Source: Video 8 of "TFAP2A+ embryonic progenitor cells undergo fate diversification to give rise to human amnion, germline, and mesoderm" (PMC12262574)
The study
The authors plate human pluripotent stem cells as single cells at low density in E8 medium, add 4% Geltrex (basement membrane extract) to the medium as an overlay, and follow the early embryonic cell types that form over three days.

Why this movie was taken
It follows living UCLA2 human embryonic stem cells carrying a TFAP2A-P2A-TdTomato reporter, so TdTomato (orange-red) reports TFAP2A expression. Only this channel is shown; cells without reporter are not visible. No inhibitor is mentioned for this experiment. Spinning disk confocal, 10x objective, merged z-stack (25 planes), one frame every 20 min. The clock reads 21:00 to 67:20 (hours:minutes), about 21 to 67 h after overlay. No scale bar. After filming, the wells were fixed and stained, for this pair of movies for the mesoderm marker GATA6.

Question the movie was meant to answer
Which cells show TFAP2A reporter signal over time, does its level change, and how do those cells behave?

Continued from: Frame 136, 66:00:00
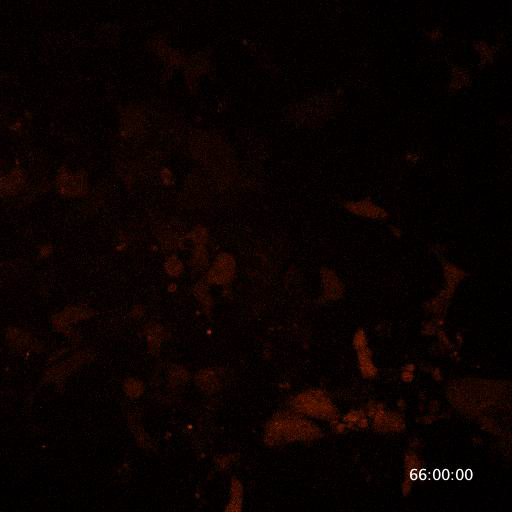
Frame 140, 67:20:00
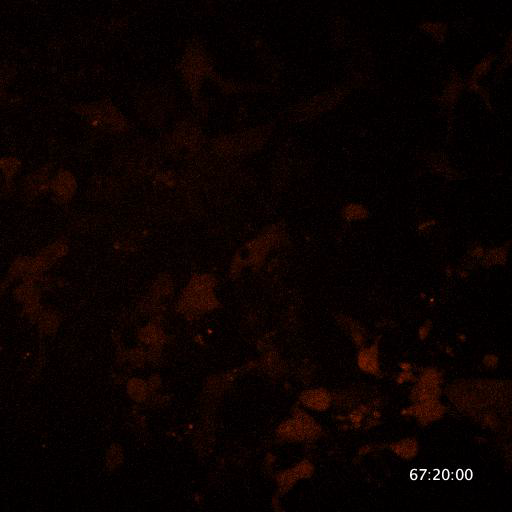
The TFAP2A-reporter cells remain motile and unevenly positive to the end, with no clear division in this last stretch but another probable death. Beyond the bead cluster, a weakly positive cell turns lumpy at 66:20 as its neighbour crawls away from it, is a mottled body at 67:00, and is only scattered beads at 67:20, as apoptotic fragmentation would produce. The surviving cell beside the older bead cluster spreads across it and meets the touching pair at 66:20, then crawls away to the large flat cell, while the beads stay behind. The pair changes contact and partly separates into an oval and a triangle. Nearby, a bright spindle forks, then contracts into a compact, horned body as a dim cell reaches it.

In the central group, a cell carries a round dark pocket at 66:20, and probably the same cell still has it at 67:00 and 67:20 after crawling. That favours a vacuole or engulfed body, although a wrapped, unlabelled neighbour is possible.

Overall, division, migration and death coexist with reporter expression. More positive cells are present than at 21 h, through division, immigration and probably some new activation. This motility fits a mesenchyme-like state, but TFAP2A reporter alone cannot separate amnion-like from mesodermal fates.

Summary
In human pluripotent stem cells exposed to Geltrex, a TFAP2A-positive population crawls, divides and repeatedly loses cells. At 21 h only a few cells carry TdTomato, two strongly and several weakly. One bright cell divides by 29:40, and its daughters share the reporter. The other fragments between 36:00 and 37:00, probably by apoptosis. Until about 43 h the cells stay in two loose groups, while very flat cells in the upper one become weakly positive. Cells then scatter, reverse, rejoin neighbours and enter from outside the field, so movement has no steady direction. Protrusion, traction and tail retraction carry single cells several cell lengths within hours, while very flat cells barely move. Weak and strong cells keep dividing (47:20, 49:40, 61:40, 64:00), and bead clusters at 61:40, 64:00 and 67:20 suggest further deaths. By 67:20 many moderate or dim cells occupy the field. Elsewhere, basement membrane overlay with low BMP4 raised TFAP2A and gave both TFAP2A/ISL1 amniotic ectoderm-like and GATA6/PDGFRA mesoderm-like cells [PMC10326346], so the reporter alone leaves identity open.

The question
Partly answered. Reporter-positive cells rise from about half a dozen at 21:00 to well over twenty at 67:20, through division and immigration. New activation is probable in at least one flat cell, which rose from near background between 41:00 and 45:00 without a visible division. Hour to hour, single-cell brightness mostly followed shape. Over the whole movie the brightest signal falls by about 60%, gradually from about 31 h on. Death of one bright cell, dilution by division, and lower TFAP2A expression could each contribute. In another movie of the study with the same clock the brightest cells stay bright beyond 60 h, so uniform bleaching is a less likely cause. Behaviour is answered best: division (29:40, 47:20, 61:40, 64:00), migration (59:40 to 60:40) and probable death (36:20, 67:20). Negative cells are invisible, and fate is unresolved.

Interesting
1. Very flat, stationary cells persist beside crawling ones; one large flat cell by the lower group is visible at 53:00, and a similar one lies there at 67:20. They could be squamous amnion-like cells beside mesoderm-like cells. The difference in behaviour is fairly sure, and the other movie also shows large spread cells beside small motile ones; the fates are a guess. Test: track cells, then stain for ISL1, GATA6, TBXT and E-cadherin.

2. Cells round up and respread without visible daughters (53:00, 64:40), and one looked fragmented yet recovered twice (55:00 and 57:40, whole again within 20 minutes each time). This may be switching between rounded, contractile and spread migration. I am fairly confident of the reversibility, less of the mechanism. Test: image membrane, histone and caspase reporters, and inhibit ROCK.

3. Round dark pockets appear in some cells (61:40, 65:40 to 67:20). The first opened, suggesting a fold or wrapped neighbour; the later one probably moved with its cell, favouring a vacuole or engulfed body, and with so much debris around, uptake of dead neighbours is plausible. Confidence is low. Test: label all membranes, nuclei and lysosomes, and inspect unmerged planes at higher magnification.

